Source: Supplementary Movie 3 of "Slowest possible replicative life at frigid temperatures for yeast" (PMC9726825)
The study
The authors keep budding yeast (S. cerevisiae, haploid W303 background) near 0 to 5 °C, follow single cells for weeks, and ask what sets the pace of the cell cycle in the cold.

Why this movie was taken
It follows one cell with cell-cycle markers at 5 °C. The culture, started at about 6,250 cells per ml with no added glutathione, spent 14 days at 5 °C before filming. Brightfield is merged with H2B-GFP (green, histone, a proxy for DNA amount, used to locate the nucleus) and Whi5-mCherry (red, a regulator of the G1-to-S transition; whether it is nuclear or cytoplasmic is used to stage the cell). Single panel. Snapshots were taken about twice a day; printed clock day 14.5 to day 23.5, 17 frames. Scale bar 3 µm.

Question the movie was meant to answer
How do the size and shape of the cell and the two markers behave over days at 5 °C, and what cell-cycle stage do they indicate?

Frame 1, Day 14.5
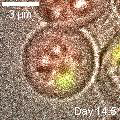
The subject is a single haploid budding yeast cell, alive after two weeks at 5 °C and pressed against neighbours. In G1, a yeast cell grows while nuclear Whi5 holds back the transcription factor SBF. Cyclin-Cdk1 activity relieves this block, perhaps helped by dilution of Whi5 as the cell grows, though that part is disputed (PMC9284753). Whi5 then leaves the nucleus, and the cell commits to Start, buds and replicates its DNA. Whi5 returns as mitosis ends. H2B-GFP marks chromatin, so it shows where the nucleus is and roughly how much DNA it holds. At 5 °C every step slows, and the movie asks which stage takes up the days.

The cell now looks unbudded: it is nearly round, about 5.5 µm across, with no visible bud or neck, though a bud above or below the focal plane could be missed. Chromatin sits in one compact nucleus about 1.5 µm wide, off-centre, so the cell has not visibly begun to divide its nucleus. Whi5-mCherry is spread through the cell body with only a small excess over the chromatin. The nucleus of the neighbour beside it has a stronger mixed signal, possibly with more Whi5. Lack of a bud suggests G1. The weak nuclear Whi5 is poor evidence that the cell has passed Start, because a companion cell from the same experiment, reported to stay in G1 throughout, also shows almost none at this first time point. G1 is therefore likeliest, but the stage remains open.

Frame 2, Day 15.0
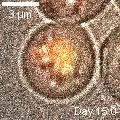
The cell now looks like a G1 cell holding Start in check: Whi5-mCherry, only slightly enriched over the chromatin at Day 14.5, is now strongly concentrated there, where the two markers overlap, and there is still no visible bud. Nuclear Whi5 would keep SBF targets such as the G1 cyclins repressed, so a cell just past Start becomes unlikely.

Whi5 enters the nucleus when Cdk activity is low and it loses its phosphates, so the cell may have imported it during these twelve hours, perhaps after finishing a division. But the companion cell reported to remain in G1 shows the same jump in nuclear Whi5 over the same twelve hours, so a cause shared by the two recordings, in imaging or in how cells settle at the start of filming, may explain much of the rise. The chromatin has also moved toward the cell centre and looks broader and softer. That broader H2B-GFP patch is not evidence of DNA replication. The cell widens only from about 5.5 to 5.7 µm, too little in one step to call growth.

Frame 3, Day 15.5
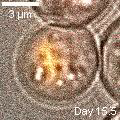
The cell probably remains in G1, because Whi5-mCherry still overlaps the H2B-GFP chromatin and no bud is visible. Seeing this overlap in a second frame, with the nucleus in a different place, supports real nuclear retention of Whi5 and makes a chance overlap less likely. Start therefore probably remains blocked.

The nucleus now lies on the opposite side of the cell centre, away from the side neighbour, and its chromatin forms a longer, narrower band. A dividing nucleus would normally stretch toward a bud neck, and this cell shows neither a neck nor two separating chromatin masses. More likely, the nucleus has turned or been pushed aside by an unlabelled vacuole; half a day allows ample time for either. Compact bright granules beside it could be lipid droplets, but they carry no specific label.

The cell is now about 6 µm across, against 5.5 µm a day earlier, as slow G1 growth would predict. Its blurred edge makes this single width uncertain.

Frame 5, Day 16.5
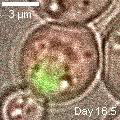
The cell has passed Start and is budding. By Day 16.0 Whi5-mCherry no longer concentrated over the chromatin, and a bud about 2 µm wide had emerged on the side facing open space. Cyclin-Cdk1 has probably phosphorylated Whi5, driving its export and freeing SBF; Whi5 now looks diffuse in the cytoplasm. Both changes fall within one half-day gap, so their order is unresolved, but their coincidence supports a real G1 exit over a focus change.

By Day 16.5 the bud has reached about 3 µm while the mother holds at about 6.2 µm. Her widening during G1 has thus nearly stopped, as expected once actin directs secretion into the bud.

The nucleus has moved from mid-cell toward the bud neck, where cytoplasmic microtubules normally pull it before anaphase. Its H2B-GFP patch is broader, which fits DNA replication but could reflect focus or orientation. The chromatin remains one mass inside the mother, so the cell is probably in S or G2/M, before nuclear division.

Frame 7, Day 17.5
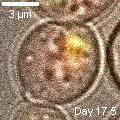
The cell has divided its nucleus and left mitosis, putting both mother and daughter back in G1. By Day 17.0 the mother's chromatin lies at the end away from the bud, while the bud, now at least 4 µm wide, has gained its own patch of mixed H2B-GFP and Whi5-mCherry signal. Anaphase spindle elongation probably drove the two masses apart, though the half-day gap hides it.

Whi5 again overlaps the chromatin in the mother, and probably in the daughter, which is partly out of view. Cdc14 typically dephosphorylates Whi5 as mitotic Cdk activity falls, allowing its import and resetting the block on Start. Loss and return in step with budding strengthen Whi5 as a stage marker here.

At Day 17.5 the mother keeps nuclear Whi5 and shows no new bud. The daughter has shifted around her, suggesting separation, though no septum is resolved. The budded phase thus lasted roughly 0.5 to 1.5 days.

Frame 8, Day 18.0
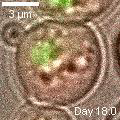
The mother has passed Start again and begun a second bud. Whi5-mCherry no longer concentrates over the chromatin, leaving a nearly pure H2B-GFP nucleus with diffuse Whi5 outside it, and a small bud about 1.5 to 2 µm across has appeared at her edge. Renewed Cdk activity has probably driven Whi5 out and freed SBF, while polarised actin and secretion build the bud. As before, both changes fall within one gap, so their order is hidden.

The nucleus has crossed to the bud's side of the cell, probably drawn by cytoplasmic microtubules, though it is not yet at the neck. Its single mass means it has not visibly divided; S phase is likely, but brightness and area cannot show replication here.

Nuclear Whi5 was seen only at Days 17.0 and 17.5, so this G1 lasted about 0.5 to 1.5 days. Successive buds are about two days apart (1.5 to 2.5), so this mother is still cycling repeatedly at 5 °C.

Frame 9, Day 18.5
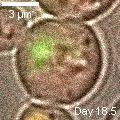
The mother remains between Start and nuclear division, putting her growth into the bud. The bud has widened from under 2 µm to about 3.5 µm and now runs past the field edge; if roughly spherical, its volume has risen severalfold in half a day. Polarised secretion probably still supplies its membrane and wall, with ribosomes and other contents entering through the neck.

H2B-GFP remains in one mass on the mother's bud-facing side, short of the neck, and the visible part of the bud shows no chromatin. She is therefore probably in S or G2/M; the patch's brighter centre and softer edge could be focus. Whi5-mCherry stays diffuse, while the nucleus of the cell that has stayed against her since the first division, probably her first daughter, shows clear overlap of both markers. The absence of Whi5 from her own nucleus is therefore unlikely to be a detection failure.

The mother measures about 6.7 µm, unchanged since Day 18.0 while the bud enlarges, but more than 1 µm wider than at Day 14.5. She has grown, apparently more between buds than during them.

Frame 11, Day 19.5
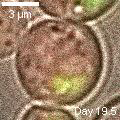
The mother has probably divided her nucleus a second time and returned to G1. At Day 19.0 she was still before anaphase: H2B-GFP was one mass pressed against the bud-facing edge, with a little signal apparently reaching into the neck, and Whi5-mCherry stayed outside it. By Day 19.5 her chromatin lies on the far side of the cell and overlaps Whi5 again, though more weakly than in her last G1. Spindle elongation would drive her share of the chromatin away from the neck, and falling mitotic Cdk activity would let Whi5 back in. The daughter's chromatin is not visible in the part of the bud in view, so its inheritance is inferred.

The large neighbour pressed against her keeps its chromatin in view but loses nuclear Whi5 in the same half-day, so her gain is not a field-wide brightness shift, and the cells are cycling out of step.

Whi5 was out of her nucleus for 1 to 2 days, and its successive returns are about 2.5 days apart. She measures 6.7 µm, the same as through the whole budded phase.

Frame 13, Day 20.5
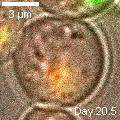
The second division is now confirmed: by Day 20.0 the second daughter, still against the mother where her bud emerged, shows her own chromatin with strong Whi5-mCherry over it. Chromatin has therefore passed into this bud, and mother and daughter are both in G1.

The mother keeps Start blocked, and her nucleus has gained Whi5. At Day 19.5 Whi5 overlapped her chromatin only weakly; at Days 20.0 and 20.5 it is strong relative to H2B-GFP, and no new bud is visible. Import probably continued after mitotic exit as remaining Cdk activity fell. The large neighbour keeps H2B-GFP without obvious nuclear Whi5, which argues against a field-wide brightness change.

Her chromatin crosses more than 3 µm to the opposite side and back within a day as a single mass, so the nucleus is moving or being pushed about rather than dividing. Nuclear position alone is therefore poor evidence of stage.

This G1 has lasted at least a day so far, still compatible with the last one. She has begun to widen again, from 6.7 to about 7.0 µm, now that no bud is taking her growth.

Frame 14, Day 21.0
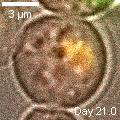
The mother is still in G1, with Start blocked: Whi5-mCherry and H2B-GFP overlap nearly as strongly as at Day 20.5, and she has no visible bud. Cdk activity has probably not yet risen enough to phosphorylate and export Whi5. If this G1 began with the weak overlap at Day 19.5, it has lasted at least 1.5 days and outlasted the previous one. Counted from the clear overlap at Day 20.0, the two could still match.

She is about 7.3 µm across, continuing the slow widening of this G1 from 6.7 µm at Day 19.5, and is larger than when she last budded. Reaching her previous budding size has therefore not been enough to trigger Start, although Whi5 dilution cannot be measured here.

Her nucleus has shifted about 2.5 µm as one mass with no neck to pull it, and the granules around it have rearranged too. Vacuole movement or rotation of the cell explains this better than pre-anaphase positioning.

The second daughter's nuclear signal has nearly gone in both markers, so her nucleus probably left view.

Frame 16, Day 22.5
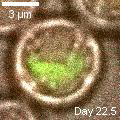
The mother has passed Start a third time, and here Whi5's exit can be seen before any visible bud. By Day 21.5 her chromatin is almost pure H2B-GFP and Whi5-mCherry has strengthened in the cytoplasm, so it has moved out rather than simply faded. Cyclin-Cdk1 has probably phosphorylated it, freeing SBF to switch on budding and S-phase genes. She has reached about 7.4 µm.

Successive exits were about 2 days apart, then about 3.5 (3 to 4), so this cycle was slower, probably mostly through a longer G1.

At Day 22.5 Whi5 is no longer clearly excluded: a modest excess lies along the chromatin, well below a typical G1 level. It could be early re-import near mitotic exit, or an effect of the marked focus change, so the stage is unclear. The cells around her keep their order but are turned by roughly 40°, so the cluster probably rotated and this is probably the same mother. A broken, bulging stretch of her edge could be a small bud overlapping her, though no neck is clear. Her chromatin forms a connected crescent nearly 5 µm long, its dimmer end toward that bulge. It may be curving around a vacuole or starting to stretch in anaphase; segregation is not shown. Her width cannot be compared at this focus.

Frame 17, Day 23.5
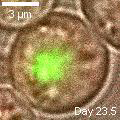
The mother, if the turned cluster is still hers, is past Start with no nuclear division in view: her chromatin is almost pure H2B-GFP, with any Whi5-mCherry weak and spread outside it. Cyclin-Cdk activity is therefore probably keeping Whi5 out now. How long it has been out is uncertain, because some Whi5 lay along the chromatin at Day 22.5. She may have stayed past Start for at least 2 days, against 0.5 to 1.5 and then 1 to 2 before, or briefly re-entered G1 during the unsampled day.

The chromatin has gone from a crescent to one compact mass about 3 µm wide. This weakens the early-anaphase reading and favours a nucleus bent around a vacuole. Its H2B-GFP signal is far stronger, roughly three times its summed G1 level at Days 20.5 to 21.0. One replication could at most double the DNA, so replication alone does not explain the rise and focus or extra histone may contribute. The suspected bud is not confirmed: no neck is clear, though a bud could lie out of plane.

She now measures about 7.8 µm, against 5.5 at first; this is net growth over nine days, close to a threefold rise in volume if she is spherical.

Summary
This yeast mother keeps cycling at 5 °C. Nuclear Whi5 normally holds SBF in check during G1; Cdk activity then exports it, the cell buds, and Whi5 returns after mitosis. She was unbudded with weak nuclear Whi5 at Day 14.5, probably in G1, and Whi5 was clearly nuclear by Days 15.0 to 15.5. It left by Day 16.0 as a bud appeared, and the bud grew at Day 16.5. By Day 17.0 mother and bud each had chromatin, and Whi5 was back. She exited G1 again by Day 18.0, budded, and began regaining nuclear Whi5 at Day 19.5; by Day 20.0 the second daughter showed her own chromatin and nuclear Whi5. A longer G1 followed through Day 21.0. Whi5 was out by Day 21.5, partly overlapped the chromatin at Day 22.5, and was out again at Day 23.5, with one chromatin mass and no confirmed bud. Her diameter rose from about 5.5 to 7.4 µm by Day 21.5 and 7.8 µm at the end, so division and growth both continued, on a scale of days.

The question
The movie answers this for two cycles and leaves the third open. The mother stays round, gains buds and enlarges slowly, widening mainly between buds: she held 6.7 µm while the second bud grew (Days 18.0 to 19.5), then reached 7.3 µm in the next G1. Whi5 overlapping H2B-GFP in an unbudded cell indicates G1 (Days 15.0 to 15.5, 17.0 to 17.5 and 19.5 to 21.0, strongest at 20.0 to 20.5); H2B-GFP alone with a bud indicates S to M (Days 16.0 to 16.5 and 18.0 to 19.0). Whi5 loss and return track budding twice, which supports the staging. Successive exits were about 2, then 3.5 days apart, so most of the added time was probably in G1. The last two frames suggest a cell past Start, but their focus and the turned cluster make stage and even identity less certain. H2B-GFP located the nucleus well but could not measure DNA content. Half-day or longer gaps hide anaphase and event order.

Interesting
First, the third cycle may stall after Start. At Day 23.5 she is large, with Whi5 out and H2B-GFP about three times its G1 level, more than one replication would give. A replication or spindle checkpoint could be holding her, but the partial Whi5 overlap at Day 22.5 also allows a brief return to G1. Confidence is low. Z-stacks with spindle and Rad52 markers, longer filming and added glutathione would test this.

Second, daughters may wait longer in G1. The cell that has touched the mother since the first division, probably her first daughter, holds nuclear Whi5 at Day 17.0 and again at Days 18.5 and 19.0, while the mother had already left G1 by Day 18.0. Daughter-specific Ace2 activity and small size delay Start at ordinary temperatures (PMC2756959). Her nucleus is only partly in view, so confidence is moderate. Tracked pairs with and without *ACE2* would test it.

Third, the nucleus wanders and changes shape during G1, moving about 2.5 to 3 µm in half a day; the companion cell reported to stay in G1 does the same. Vacuoles may push it, or the whole cell may roll. Displacement is clear; its cause is not. A vacuole dye with bud-scar staining, imaged every few minutes, would separate these.

